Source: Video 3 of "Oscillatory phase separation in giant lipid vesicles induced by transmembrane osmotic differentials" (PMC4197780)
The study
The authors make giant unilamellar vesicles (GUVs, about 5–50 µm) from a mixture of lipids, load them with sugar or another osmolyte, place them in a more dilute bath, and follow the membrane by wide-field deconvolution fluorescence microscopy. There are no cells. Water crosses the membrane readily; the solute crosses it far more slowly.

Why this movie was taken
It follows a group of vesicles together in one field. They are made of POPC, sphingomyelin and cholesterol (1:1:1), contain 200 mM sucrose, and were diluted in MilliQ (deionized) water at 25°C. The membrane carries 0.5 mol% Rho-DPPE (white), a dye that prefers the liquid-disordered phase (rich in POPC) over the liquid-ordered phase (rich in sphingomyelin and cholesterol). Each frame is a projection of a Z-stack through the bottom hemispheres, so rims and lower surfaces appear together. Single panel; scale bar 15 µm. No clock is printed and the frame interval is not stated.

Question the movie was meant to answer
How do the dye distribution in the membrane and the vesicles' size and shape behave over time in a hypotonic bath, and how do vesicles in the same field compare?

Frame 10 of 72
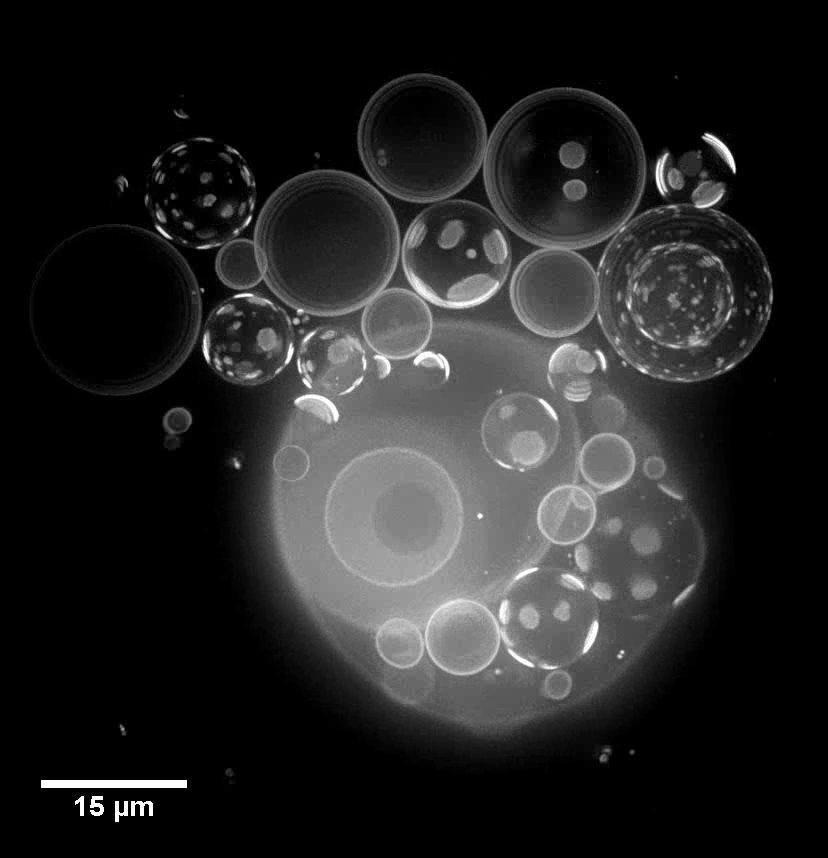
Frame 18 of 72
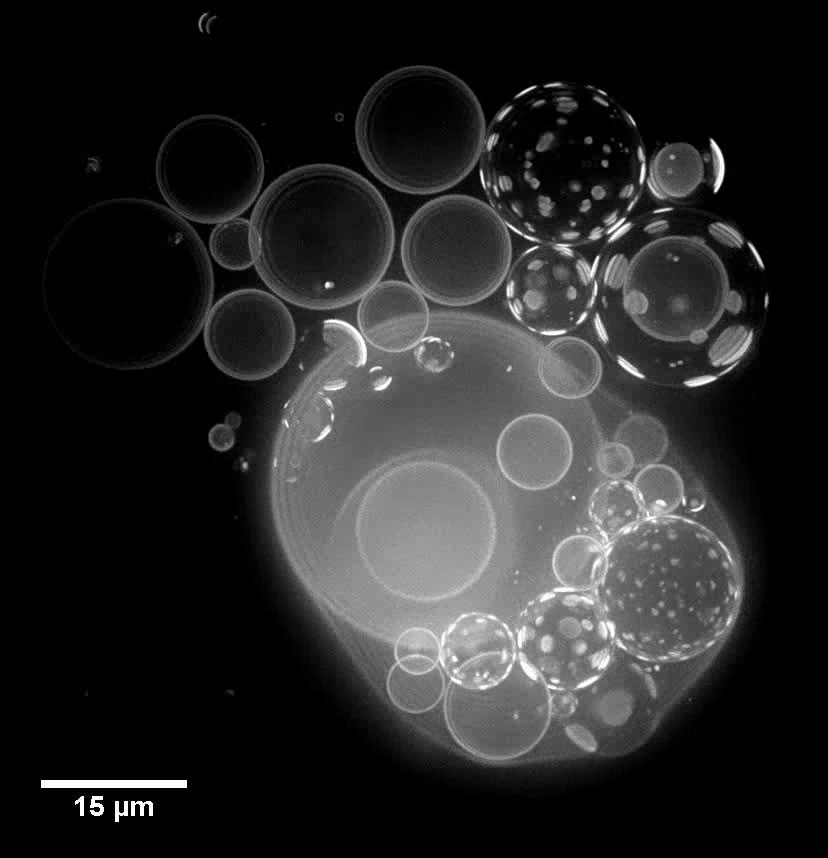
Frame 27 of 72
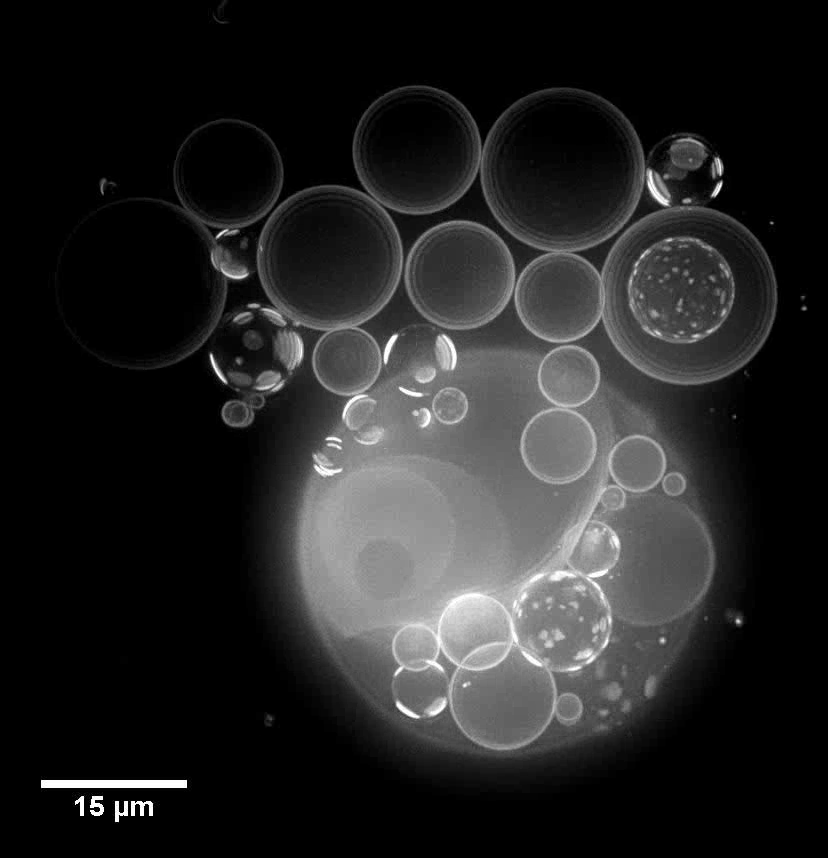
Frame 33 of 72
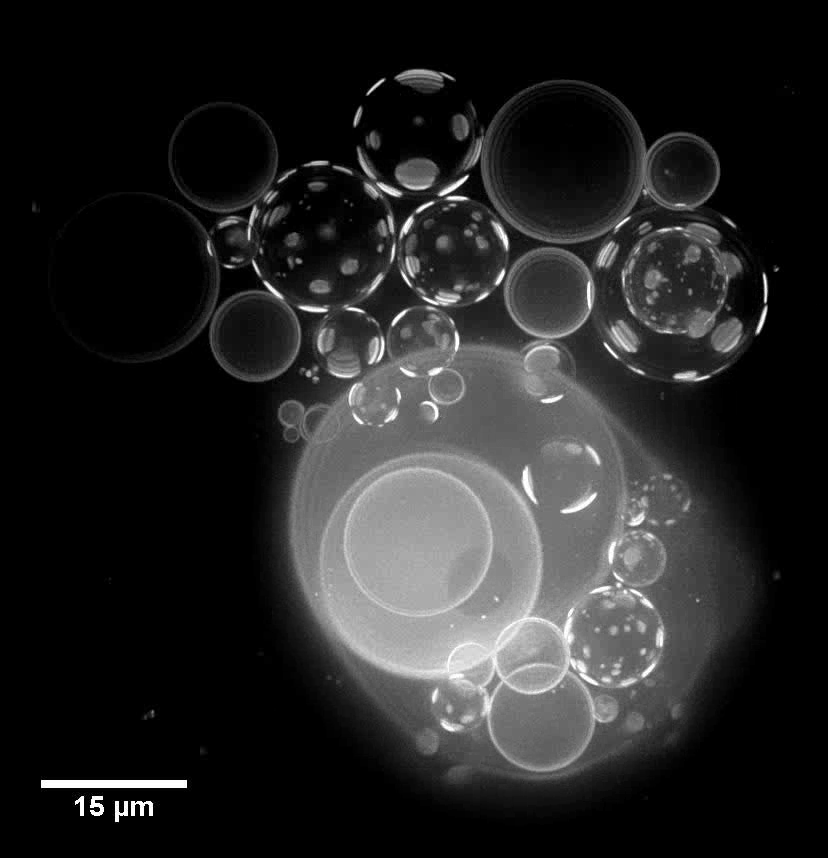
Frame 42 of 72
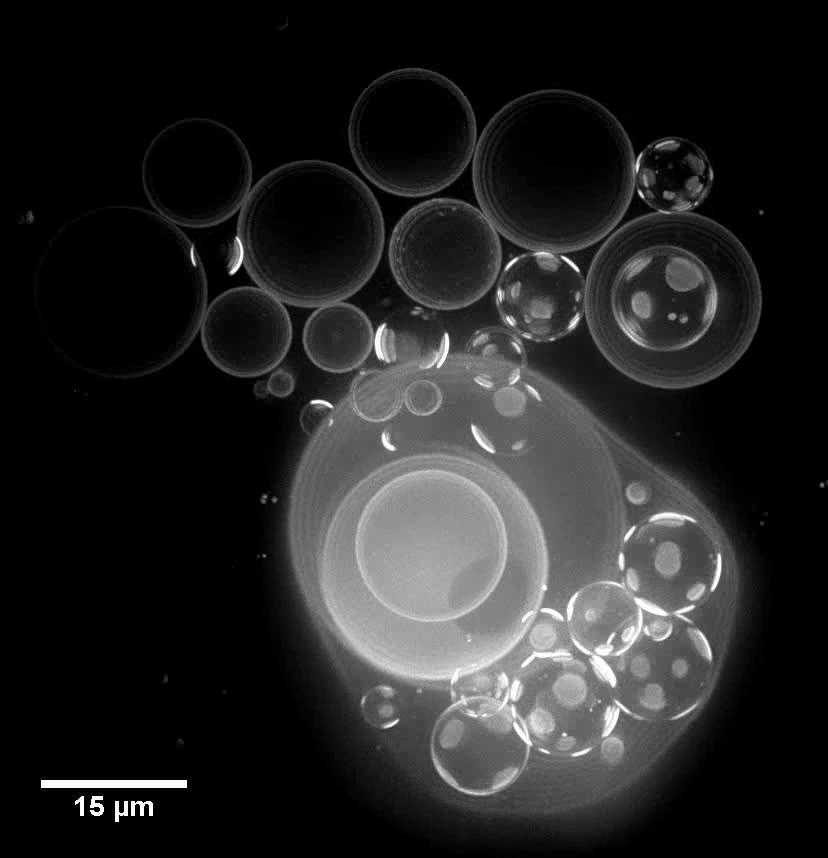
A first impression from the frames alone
Long-lived dim discs that shrink, vanish, reappear and grow on a different rhythm from the POPC-rich domains. Frames: a sharply bounded dim disc nearly fills the innermost ring at 5-7, is clearly smaller by 9-13 and is not seen at 15. A dim rounded area returns by 27, is larger by 35-39, gains a second one by 43-45, and is gone at 49. The discs persist through patched and even states of the guest, so they do not follow its cycle. Inference: they may be contact or adhesion zones between stacked membranes, a large ordered domain, or a hemifusion diaphragm, where one bilayer replaces two and dye signal falls. A diaphragm that grows and then disappears would be a membrane-topology event the notes do not consider. Contact with a surface or an object below, or a deconvolution shadow, could also do it.

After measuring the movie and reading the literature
Dim discs are probably dye-poor membrane patches
The dim discs that come and go in one nested vesicle are real, and are best read, without direct proof, as dye-poor patches of membrane in a dye-rich vesicle wall, because one un-nested vesicle in another movie of the paper shows dark patches that appear, merge and vanish.

What the discs are made of cannot be proved here: there is one dye and one projection, no raw slices, and my intensity test was inconclusive.

The discs themselves are real: three, in two episodes, in one nested vesicle. The first fills much of the innermost ring at frames 5-8, shrinks from about 5.7 to 1.9 um in radius, and is gone at frame 15. A dim ellipse at the limb in frame 2 is probably the same feature. A second appears by frames 26-27, enlarges, is joined by a third at frame 43, and both are lost between frames 48 and 49. A blind circle search scores at least 5.0 in frames 4-14 and 6.6 in frames 43-48, against at most 4.0 in disc-free frames; in frames 26-42 it overlaps the null and the case rests on profiles.

The contact idea can be tested for disc 2. It extends outside the guest, whose rim stays bright across it in five of five profiled frames, and whose bright domains lie over it. It is therefore not in the guest membrane and not a guest-host diaphragm; it most likely sits in the next vesicle out. Episode 1 is weaker: its disc stays within the guest's outline, and both the guest ring and the dimming fade as the disc shrinks, leaving room for a focus or stack-range effect, although the disc is off-centre.

The best comparison is Video 2, where one of two main vesicles, with no visible nesting, twice turns from even to small dark patches that merge into large dark discs and then disappear. Since Rho-DPPE prefers the disordered phase, dye-poor ordered patches in a dye-rich wall are the simplest reading. Against it: four of five other movies show no such discs on sampled frames, Video 3 lacks the small-patch stage, and the discs are far shallower than those in Video 2. An earlier idea that dark-disc vesicles cycle more slowly does not survive: their first episode is as long as the neighbour's second. Uneven composition between vesicles, proposed for static GUVs (PMC12848276), is a possible but untested cause.

The source paper pictures both: dark discs in Figure 2A, and these nested discs in two panels of Figure 2B. The passages read describe only bright domains in ordered surroundings. A plaque between two outer membranes remains possible, at about 6%. Overall: a genuine observation, probably ordinary.

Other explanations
1. Guest-host contact or hemifusion diaphragm: about 2% for episode 2 (disc extends beyond the guest; rim undimmed in 5 of 5 profiled frames; guest domains cross it); about 12% for episode 1, where the disc stays inside the guest outline.
2. Contact or hemifusion between the host and another enclosing membrane: about 10%. For: several nested rings; a one-bilayer loss would look similar; the intensity test cannot exclude it. Against: two discs at once, one moving in from the limb; Video 2 shows similar discs without visible nesting.
3. Z-range, projection or deconvolution artefact: about 20% for episode 1, 7% for episode 2. For: in episode 1 guest-ring contrast falls from about 40 to 13 grey levels as the disc shrinks, so focus was changing; raw slices are not available. Against: the disc is about 10-17 px off the guest centre in most well-fitted frames, more by frames 13-14, where a spherical cap should be concentric; in episode 2 there are two discs near the host's edge.
4. Large open pore: under 3%. At about 9 s per frame (estimated from Figure 2B times) it would have to stay open for minutes.
5. Gel or solid patch: about 5%; round outlines argue for fluid.

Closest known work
Nearest: PMC4197780 (source; passages and Figures 2, 3, 6 opened): same lipids, dye and cycling, and Figure 2A already pictures a dark-disc vesicle. Left as new: only naming the dim discs in 1 nested vesicle, and showing that disc 2 is outside the guest membrane.
PMC12848276 (opened): rhodamine-lipid GUVs with dark regions identified as ordered domains, some vesicles of the same mixture lacking them, attributed to uneven composition. Differs: other lipids, static, no osmotic cycling.
PMC5374201 (opened): SNARE-mediated hemifused GUV pairs arrested by myricetin; cites protein-free diaphragms (Nikolaus 2010, not opened). Differs: different system; the passages read do not describe drifting dim discs.
PMC10859933 (search abstract only): osmotic-stress cycles and GUV remodelling.

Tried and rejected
Dropped on re-checking: that dark-disc vesicles cycle on a slower rhythm. In Video 2 the dark-disc vesicle has 2 complete episodes (about 70 and 145 s) and its bright-patch neighbour has 2 complete episodes (first seen only around frame 61, so under about 25 s; second about frames 571-751, about 70 s) and begins a third near frame 991. The dark episodes are longer pair by pair (2 of 2), but the first dark one equals the second bright one, so no general difference follows.
Inconclusive: additivity. The edge step of the disc inside the guest ring is about 13-20 grey levels, smaller than outside, on a sloping background, so intensity cannot separate a one-bilayer loss from an ordered domain.
Failed: ellipse fit at frame 2; fits of rim-crossing discs unstable; circle search overlaps the null in frames 26-42.
Not run: whether the host shrinks when discs vanish (swell-burst test). Literature searches on hemifusion and composition heterogeneity found no closer match.

